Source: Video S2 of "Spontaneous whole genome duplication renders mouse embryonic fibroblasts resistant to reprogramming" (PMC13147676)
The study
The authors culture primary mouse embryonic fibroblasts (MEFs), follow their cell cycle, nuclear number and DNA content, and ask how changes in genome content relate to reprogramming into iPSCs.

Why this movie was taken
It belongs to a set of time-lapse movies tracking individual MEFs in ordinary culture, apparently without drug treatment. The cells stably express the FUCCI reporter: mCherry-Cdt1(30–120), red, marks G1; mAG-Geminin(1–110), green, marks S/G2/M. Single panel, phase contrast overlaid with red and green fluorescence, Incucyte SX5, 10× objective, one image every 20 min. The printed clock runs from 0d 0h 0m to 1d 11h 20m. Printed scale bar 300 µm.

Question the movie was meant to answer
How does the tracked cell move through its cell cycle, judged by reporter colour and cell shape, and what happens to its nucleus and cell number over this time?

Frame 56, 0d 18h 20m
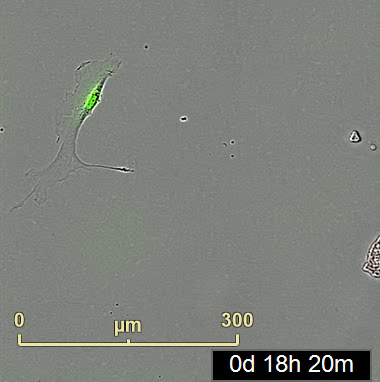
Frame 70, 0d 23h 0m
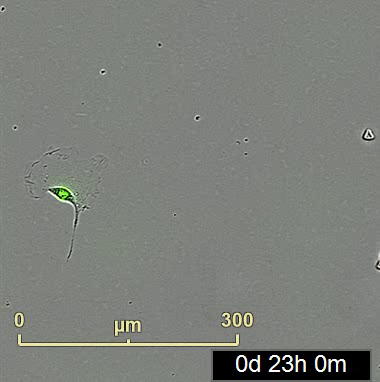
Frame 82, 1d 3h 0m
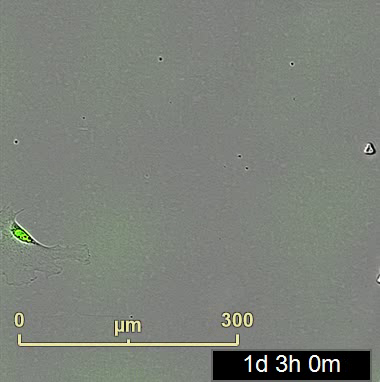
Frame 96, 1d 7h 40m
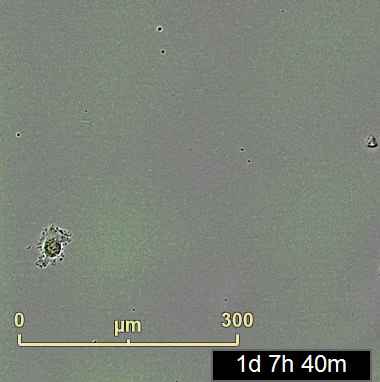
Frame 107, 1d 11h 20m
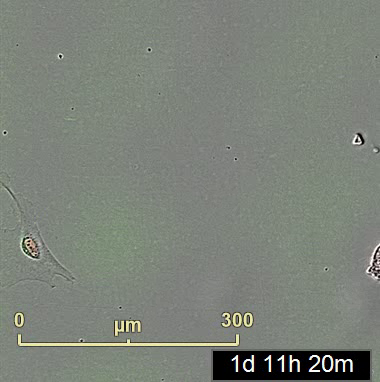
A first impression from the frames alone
Geminin holds a plateau for over 2 h, then collapses within one 20 min interval, which fits a late anaphase-like APC/C switch as well as classic slippage. Seen: the rounded body keeps a similar Geminin level from about 1d 4h 40m to 1d 7h, falls to near background by 1d 7h 20m, and shows no cleft in the sampled frames. Re-spreading has begun by 1d 7h 40m. Known: in classic slippage, slow leaky proteolysis of cyclin B under an active checkpoint erodes Cdk1 activity, whereas checkpoint satisfaction releases APC/C abruptly. Inference: the plateau and sharp drop leave open that the checkpoint was finally satisfied and that segregation or cleavage failed, with chromosomes regrouped into one nucleus. This weakens the notes' preference for slippage. A late Cdh1 switch after slow cyclin B loss could also make Geminin fall suddenly, so the reporter alone cannot decide.

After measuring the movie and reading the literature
Long mitotic arrest ends in one sudden step
One mouse fibroblast stayed rounded and green for over two hours, lost nearly all of its green cell-cycle marker between two images 20 minutes apart and flattened again as one cell; eight other mitoses lost the marker just as suddenly, so the sudden loss does not tell us why this division failed.

What cannot be tested comes first: the movie has no cyclin B, kinetochore or DNA marker and one image per 20 minutes, so why this division failed is not measurable here.

The observation itself holds, in one cell. The fibroblast contracts at 1d 4h 20m and stays a smooth green ball from 1d 4h 40m to 1d 7h 0m. It is round but nearly colourless at 1d 7h 20m and spreading at 1d 7h 40m. Green is flat within 10% over eight frames, then falls to 2-9% of its level in one interval, depending on the measure, and does not return.

How firm is the plateau? The slope is -3% per hour, with an interval from -14 to +8. A 20% per hour decline would have been caught, while 5-10% per hour mostly would not. The movie is a compressed, contrast-scaled overlay in which colour depends on phase brightness, so it is not raw intensity.

The other movies settle what the sharp drop means. In 8 of 8 further mitoses green falls to 1.3% or less within one interval: one cytokinesis failure in Video S1, one DMSO cell later binucleate, and six in the p38-inhibitor movie, where several plainly divide. Without rounding, in the endoreplication movie, green fades over two to three frames. A one-frame collapse is what mitotic exit looks like at this sampling, so it does not move the verdict away from slippage. What is unusual is duration: eight rounded green frames here, one or two in each of the eight others. The final single nucleus also differs from the two nuclei of the failed-cytokinesis cell.

Several results limit my reading. The DMSO cell shows no clear lobes just after losing green, yet becomes binucleate, so missing lobes do not prove that no anaphase occurred. No untreated normal division was available. Drug-arrested HeLa cells lose the FUCCI signal progressively before slipping, with timing set by CDC20 and not CDH1; the flat plateau here fits that poorly, though a slow loss could be missed.

The paper prints this cell as its slippage example, leaves out the two switch frames and plots no kinetics; Fig. 3 and Fig. S3 add none. Primary fibroblasts with oncogenic Ras already show normal-length mitosis ending in binucleation and long arrest ending in slippage.

I favour slippage at about 60%, and late checkpoint release with failed segregation at about one in four. The reader is right that Geminin alone cannot decide, but the sharp drop does not weaken slippage. It is one cell, with no repeat.

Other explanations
1. Checkpoint satisfied late, then segregation or cleavage fails and chromosomes regroup into one nucleus (about 27%). For: flat plateau, sharp drop, no DNA marker, 20 min gaps; missing lobes do not exclude it. Against: single nucleus; no elongation beyond aspect ratio 1.16 in the one dark round frame. The sharp drop does not favour it, since 8 of 8 mitoses show it whatever the outcome. 
2. Cytokinesis failure with two overlapping or pressed nuclei (about 8%). For: long, notched nucleus in frames 97-103. Against: one continuous outline in frames 104-108; CF pair clearly separate. Judged by eye only. 
3. Display scaling hides a gradual loss (about 15% as a contributor, compatible with any of the above). For: interphase colour ceiling, phase-dependent colour. Against: rounded body lies below the ceiling and another round cell is brighter. It cannot produce the fall to 2-9%. 
4. Dropped green channel or focus loss at frame 95 (under 2%): background unchanged and green stays absent to frame 105.

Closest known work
Nearest: PMC7098889 (opened). Same: FUCCI APC/C reporter used to follow slippage, its destruction taken as the end of mitosis. Differs: HeLa in nocodazole; reporter declines progressively during arrest; slippage timing depends on CDC20, not CDH1, which argues against the reader's Cdh1 switch as the timer. Left as new: one untreated primary MEF with a plateau not visibly declining over about 2.3 h; a single cell on a display-scaled movie. 
PMC4562906 (opened by keyword): primary human fibroblasts with H-RasV12; binucleation after normal-length mitosis against slippage after prolonged arrest. Same two classes by duration; differs in oncogene, in GFP-Lamin A marker and in giving highly multinucleated cells. Slippage there was seen only in induced cells. 
PMC13147676 (source, opened): same cell and label, no kinetics. 
PMC3305350 (abstract only): yeast, premature APC/C-Cdh1 drives slippage with the checkpoint active. PMC3772928 (abstract only): slow cyclin B degradation drives slippage in human cells.

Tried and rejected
My first draft counted 6 comparison mitoses; a recount with measurement gives 8. It also leaned on absence of lobes, now downgraded because of the file 11 cell. Tracking in a check locked on the scale bar after frame 94; discarded and redone. Halo-shape script crashed; replaced. The a check EnR sums lost the nucleus from frame 71; re-measured in a check (G-R 80, 34, -3, -46 in frames 70-73). A check by-brightness readings for other3 frame 29 and other2 frame 34 were mis-centred or contaminated; unused. In a check the file 11 frames 33-34 lie beside the scale-bar digits, so only the zero afterwards is relied on, and file 12 cell F frame 78 was mis-centred and is not used. Searches for Geminin timing and for slippage under an active checkpoint in vertebrate cells gave no direct primary source.

